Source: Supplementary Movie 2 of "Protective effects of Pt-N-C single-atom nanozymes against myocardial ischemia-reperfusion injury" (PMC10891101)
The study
The authors made PtsaN-C, single platinum atoms held by nitrogen on graphene quantum dots, designed to mimic antioxidant enzymes that break down reactive oxygen species. They test it in cultured rat heart cells put through oxygen-glucose deprivation and reoxygenation (OGD/R, a dish model of ischemia/reperfusion), and in mice.

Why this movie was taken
It is one of four films of primary neonatal rat cardiomyocytes (from 1 to 3 day old Sprague-Dawley rats) made to compare contractile activity: unstimulated, PtsaN-C alone, OGD/R, and OGD/R plus PtsaN-C. This one is PtsaN-C alone, without OGD/R. The dose and incubation time for this film are not stated (10 µg/ml was used in the OGD/R experiments). Single panel, greyscale, apparently transmitted light with no fluorescent marker; the authors say contraction was imaged on a confocal microscope. 49 frames; no clock or scale bar is visible in the first and last frames, and the frame interval is not given.

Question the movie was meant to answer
What contractile activity, if any, do the cells show in the presence of PtsaN-C, and where in the field?

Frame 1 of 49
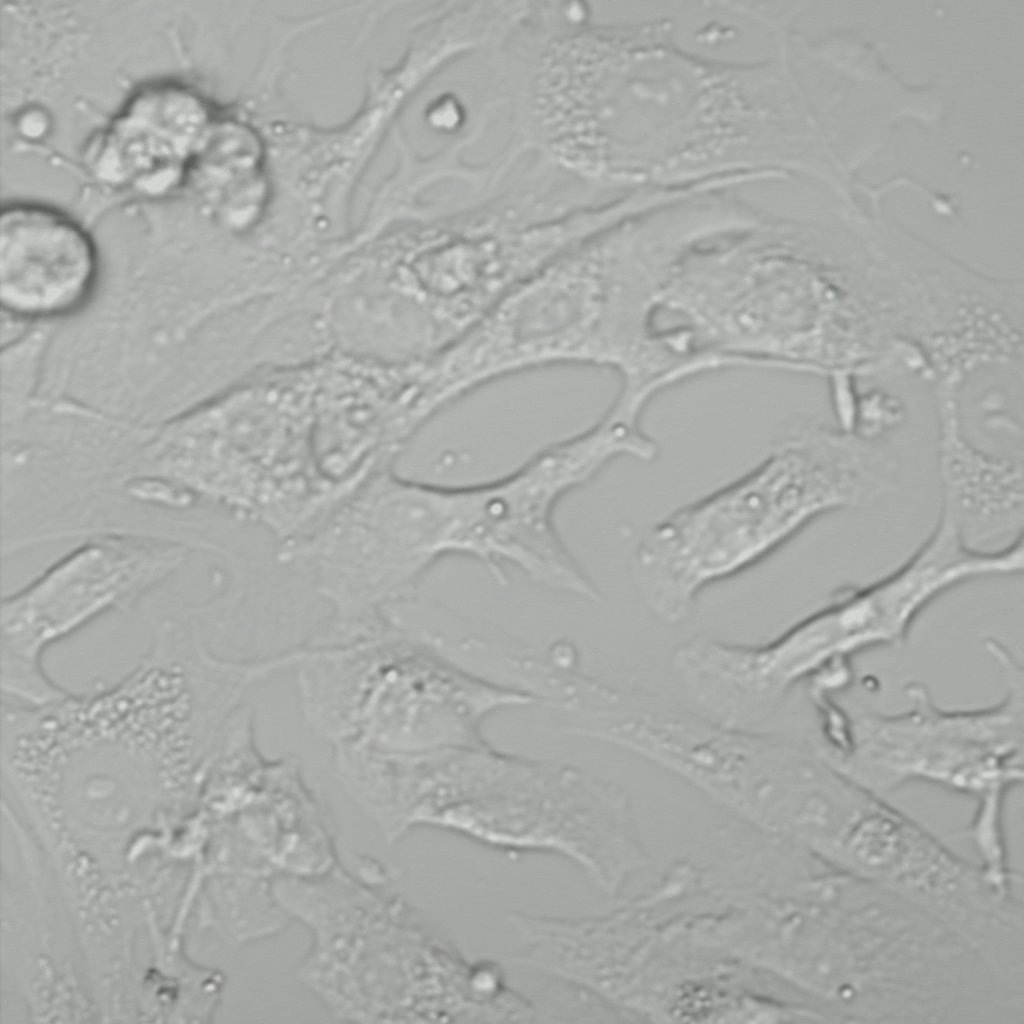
Neonatal rat heart cells have settled into a sparse, partly connected network, in which any cardiomyocyte that beats must pull against its own adhesions and its neighbours. In such cultures, some myocytes usually depolarise spontaneously. Calcium entering through L-type channels triggers more release from the sarcoplasmic reticulum, myofibrils shorten, and calcium is then pumped back so the cell relaxes. Gap junctions can pass the beat between touching cells, while isolated cells keep their own rhythm. ATP from mitochondria powers the cycle, and excess reactive oxygen species can disrupt its calcium handling. This film asks whether uninjured cells contract with the ROS-scavenging PtsaN-C present; alone, it cannot show protection from OGD/R.

Most cells look attached and spread, with visible nuclei, granular cytoplasm and thin processes bridging cell-free gaps. A compact, straight-sided cell sits nearly alone in the central gap, and a thicker elongated cell lies beside it; both are plausible myocytes. The very flat, broad cells could be fibroblasts, which commonly persist in these preparations, but without a marker or visible striations identity stays uncertain. The few rounded, refractile bodies are probably loosely attached or dying cells, and cannot be blamed on the particles. One still frame cannot tell a relaxed cell from a contracted one, so beating remains to be seen.

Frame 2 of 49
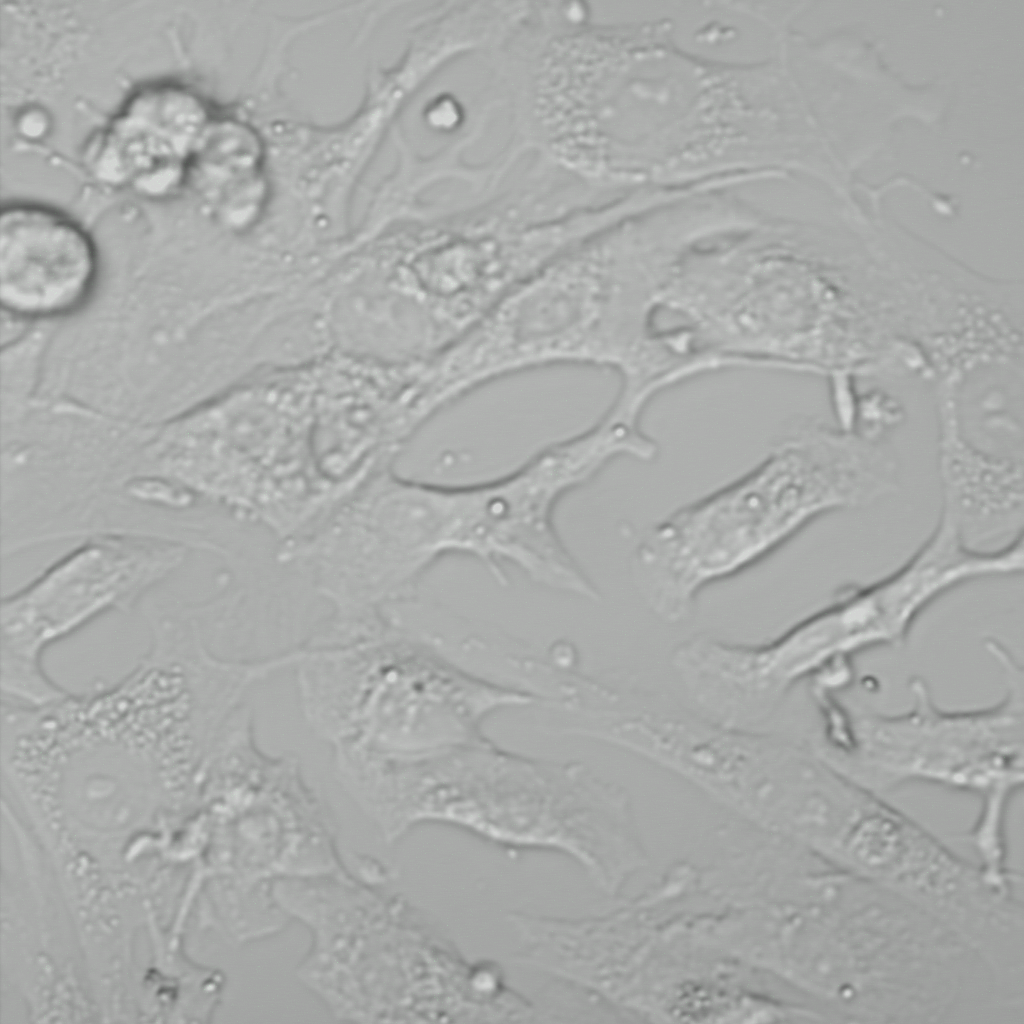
Several heart cells in the lower field probably relax together from a beat that the first frame had caught in progress. The lower-left myocyte goes from bunched and strongly refractile, with sharp folds around its nucleus, to flatter and smoother, with the round nucleus now plain. Its neighbour across the narrow gap moves further: its arched free edge and granules slide back and its nucleus clears. The cell beyond the free bead, next to the branched cell, also lengthens again. Falling cytosolic calcium would let cross-bridges detach, so each shortened body spreads back toward its adhesions.

Separate cells recovering in the same interval suggests a shared trigger, through gap junctions or cells lying between them, although one active cell could also pull passively on those it touches. The first-frame displacement starts at one straight level across all three cells, while those above it hold still. That fits a beat beginning partway through a line-by-line confocal scan, so stillness above that level does not show that the upper cells were inactive. One beat cannot establish a rhythm.

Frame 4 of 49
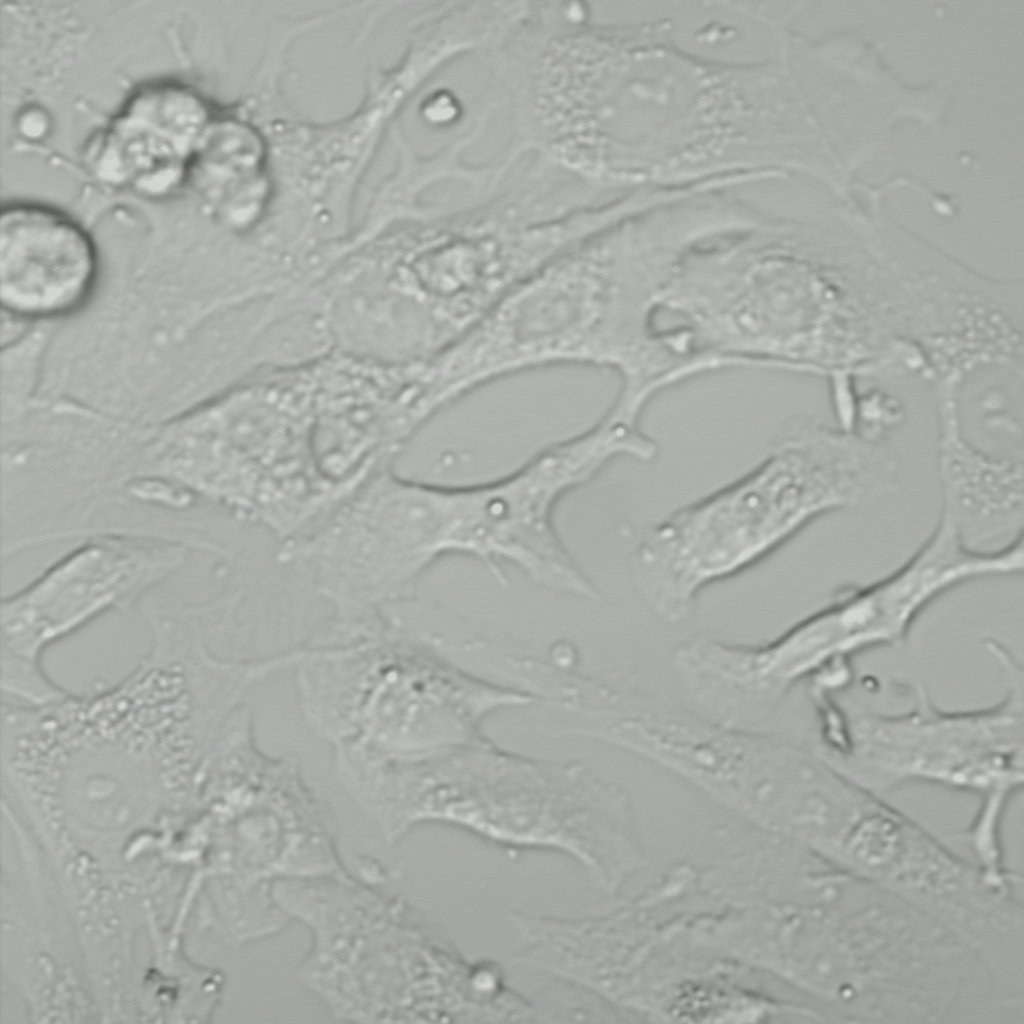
The granular flat cell beside the rounded clump probably twitches at the end of this interval. In frame 4 its granules and straight arm shift together, and the lower part of the clump is carried a little with them, while the top of the clump stays in place. A movement shared across the cell body within one frame fits myofibril shortening better than membrane ruffling, with the clump perhaps only riding on the sheet. Relaxation has not been seen yet.

This beat stays local. The large rounded cell and the cells around the oval gap hold still, as do the lower-left myocyte, the isolated straight-sided cell and the branched cell beside it. The lower cells therefore remain at the relaxed length they reached after the first frame.

A slower change accompanies it: the small bright fold beside the clump changes orientation from frame to frame beneath a smooth arc that itself keeps its place. It could be a remodelling bleb or ruffle, but a loosely tethered fragment turning in the medium would look the same.

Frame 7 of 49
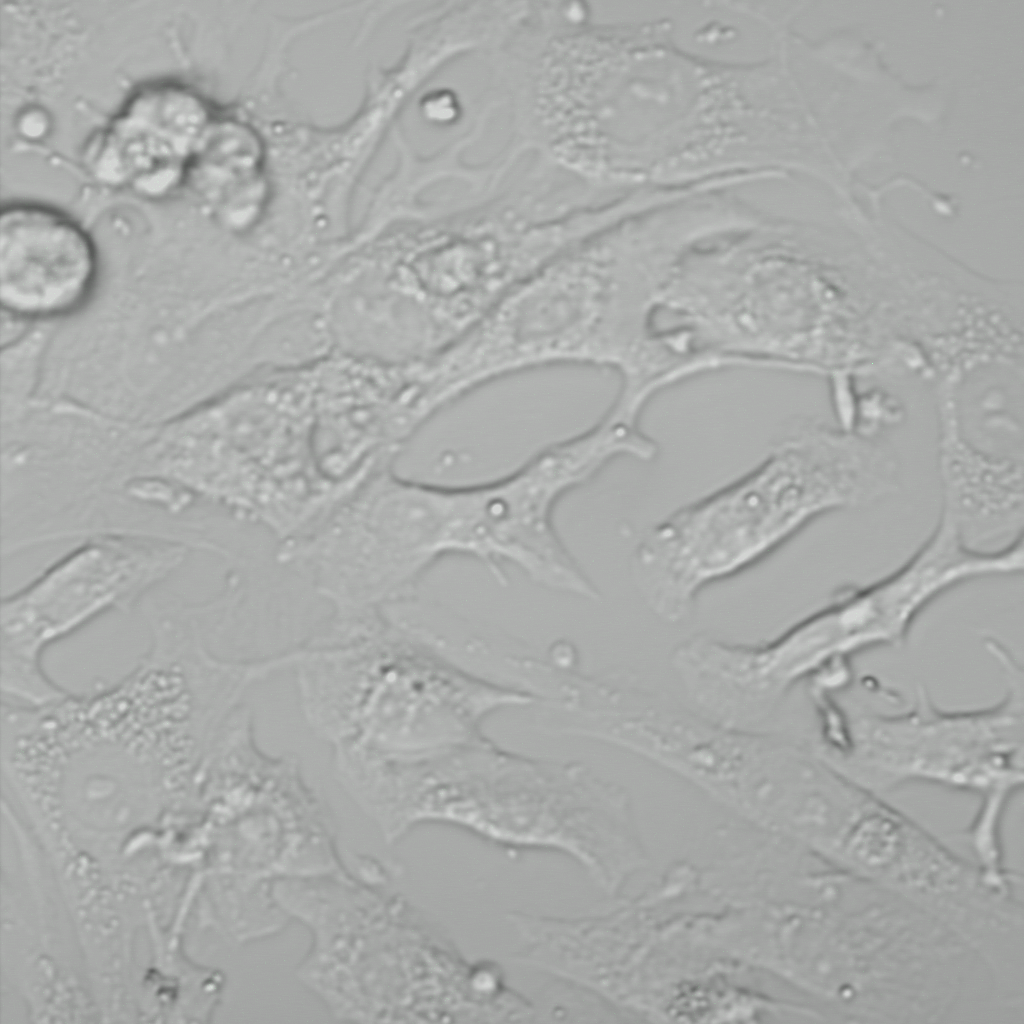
The granular flat cell beside the rounded clump relaxes as the interval opens: its granules and straight arm return to their resting places in the first frame after the twitch, and the clump settles back with them. Such a quick, complete return supports a myocyte beat over migration or ruffling, because elastic recoil follows as soon as calcium falls and cross-bridges detach.

The rest of the field then stays quiet. The lower-left myocyte keeps its flat body and plain nucleus, the isolated straight-sided cell and its branched neighbour hold their ends and edges, and the oval gap keeps its outline. The cells are therefore resting at a stable length, not creeping or in contracture.

The slower changes are at surfaces. The bright fold by the clump becomes more ring-like, and a small oval body below the granular central cell becomes more lobed; both fit membrane remodelling or loosely attached fragments.

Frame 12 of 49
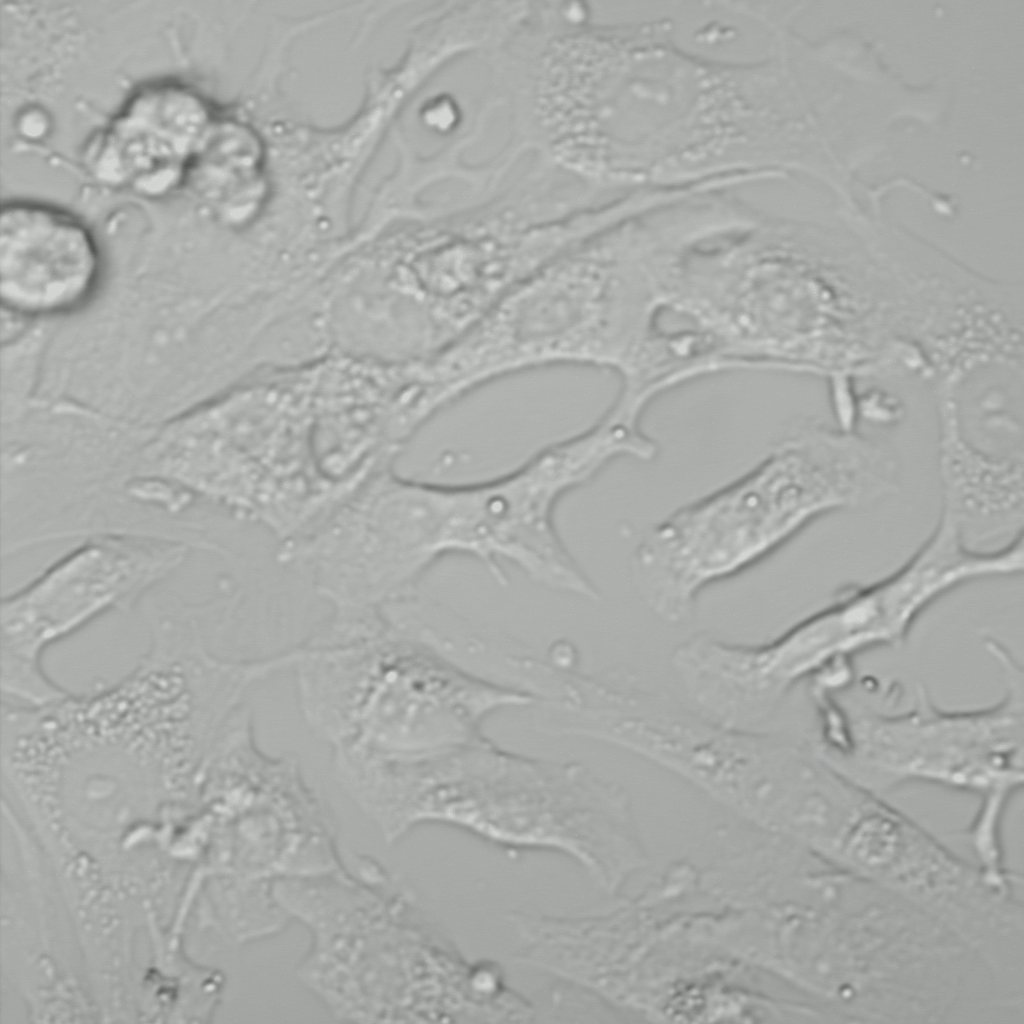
A contraction passes through the upper sheet at the end of this interval, after several quiet frames. In frame 12 the large rounded cell bulges and turns angular, the broad flat cell beside it is pulled taut so that its wavy ridge fades, and the cell at the upper right of the oval gap shifts as a whole, opening the dark space in its folded margin. The gap itself narrows slightly, as the cell below pulls its rim inward. Calcium-triggered shortening in some of these cells, passed to others electrically or by pulling, explains such widespread movement within one frame better than separate membrane folds remodelling.

The movement begins along one straight level across unconnected parts of the sheet and weakens further down, where the branched cell is displaced only slightly toward its branches and the isolated straight-sided cell barely at all. If the confocal scans line by line, as the sharp edge suggests, the lower cells were recorded later, during relaxation. Their small shifts, and the stillness of the lower-left myocyte, therefore cannot be read as weak or absent contraction. Return has yet to be seen.

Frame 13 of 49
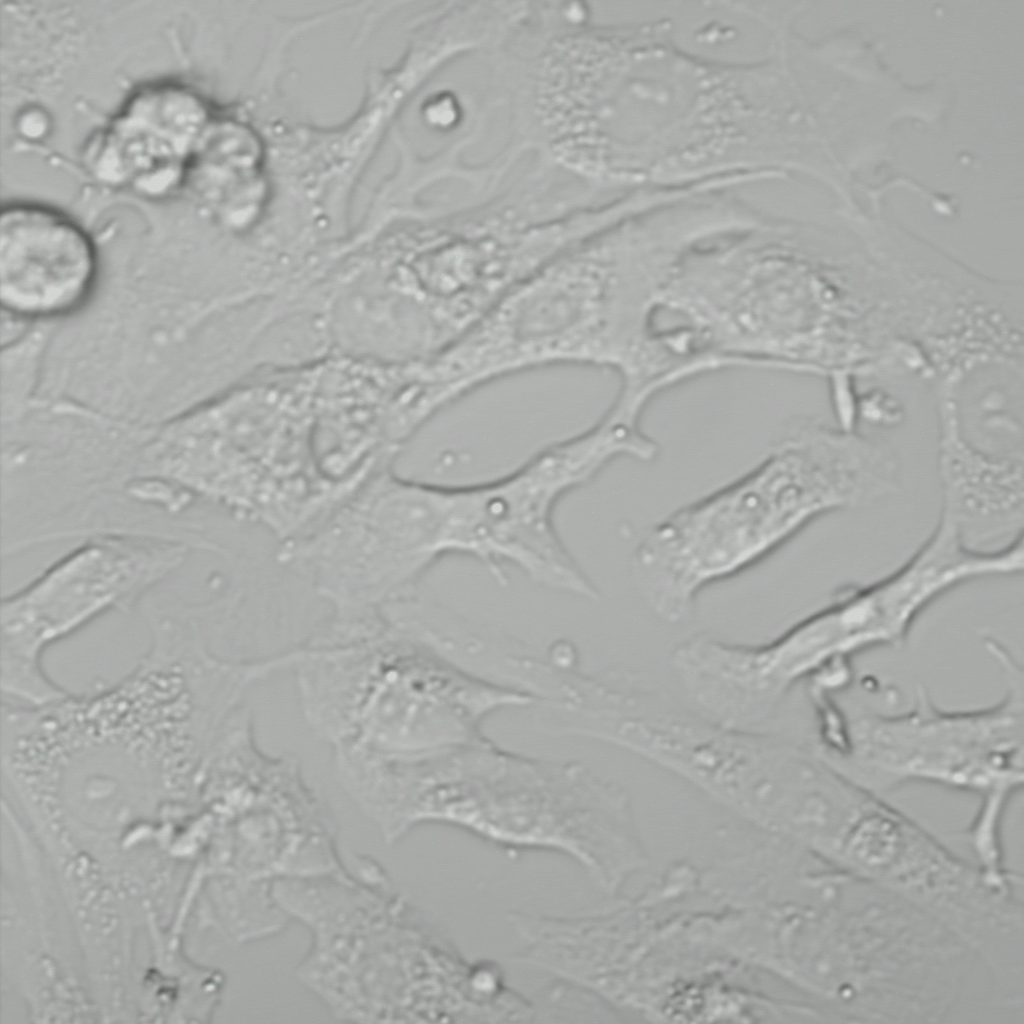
The upper sheet relaxes from its contraction. The large rounded cell springs back from its angular, bulged outline to a smooth one, the folded margin above the oval gap returns toward its earlier shape, and the gap widens again. The wavy ridge reappears in the broad flat cell along the path it held before the beat. The ridge is therefore the slack state of this sheet, which contraction pulls flat, and not a newly built actin ruffle. Falling calcium and detaching cross-bridges would let the cells and their stretched adhesions recoil this quickly.

Recovery across the whole sheet within one interval argues against a local bleb or a loosely held cell rocking. It does not show which cells generate force, because fibroblasts or rounded cells attached to a contracting sheet would move with it. The small bright fold beside the clump straightens and points outward, continuing its own changes.

The branched cell is back at its resting position, and the lower-left myocyte and isolated straight-sided cell show no shortening in this frame.

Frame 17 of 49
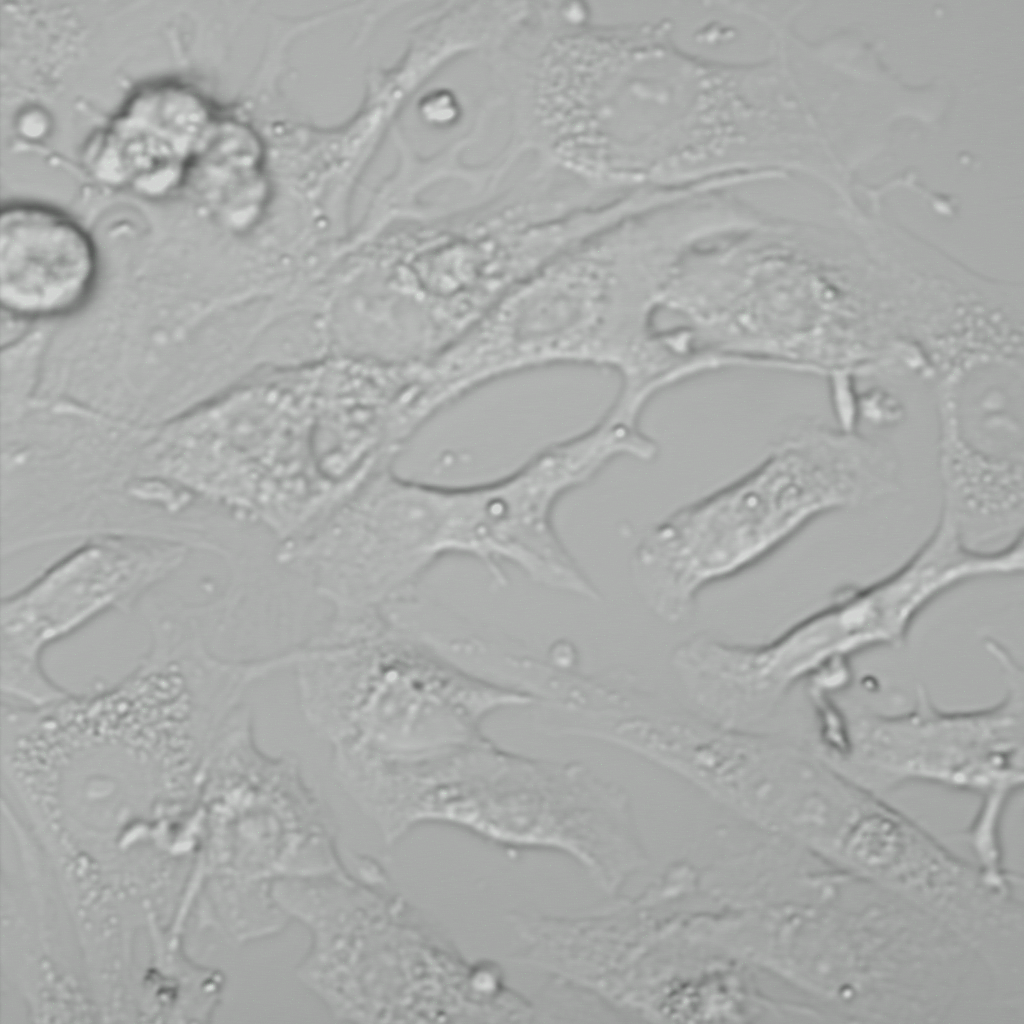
The network rests between beats. The large rounded cell stays smooth, the cells around the oval gap hold their edges, and the wavy ridge in the broad flat cell keeps its shape and contrast, as expected of a sheet left slack after contraction. The isolated straight-sided cell keeps its length, width and granule spacing, and the branched cell beside it and the lower-left myocyte also hold still. Calcium is presumably low in the myocytes and most cross-bridges detached. Several frames of rest after one brief beat suggest a twitch much shorter than the pause between twitches, although contractions falling between scans could be missed.

The small bright fold by the clump keeps turning, from pointing outward to a small arch, while the arc above it and the cell borders stay fixed. A tethered fragment turning in the medium is at least as likely as an actin-driven ruffle or bleb. None of this can be attributed to PtsaN-C.

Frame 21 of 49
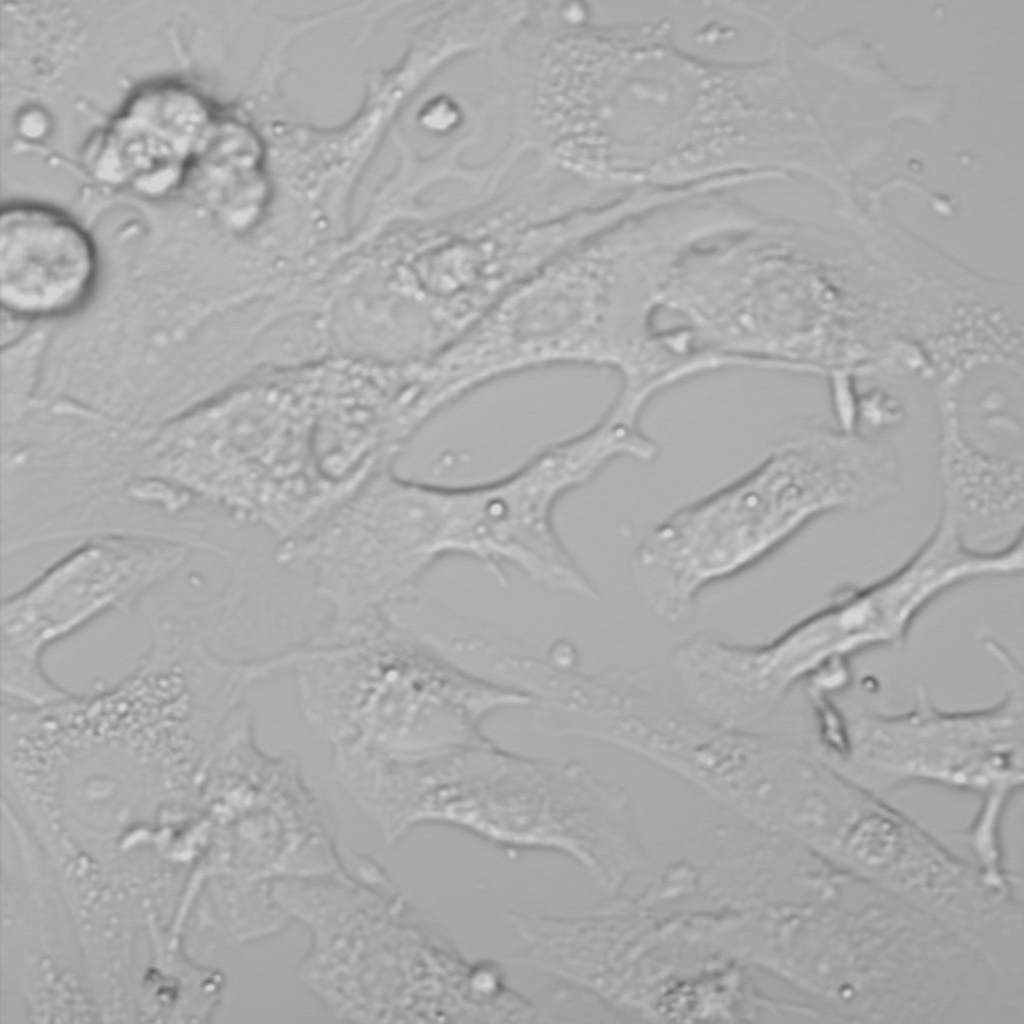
The network stays at rest. The isolated straight-sided cell keeps its ends, width and internal granules in place, the cells around the oval gap neither draw it in nor let it widen, and the wavy ridge in the broad flat cell is as marked as before, so the upper sheet remains slack. Stable resting positions across successive frames argue against sustained contracture or a slow network-wide pull. In diastole, myocytes pump calcium back into the sarcoplasmic reticulum and out of the cell, which keeps them at a steady length until the next trigger.

The long pause since the frame 12 beat fits a slow or irregular pacemaker, although a contraction that fell between scans would leave no trace. The small arch near the clump narrows to a compact bright fold, probably a tethered fragment or bleb changing orientation. The quiet cannot be attributed to PtsaN-C from this film alone.

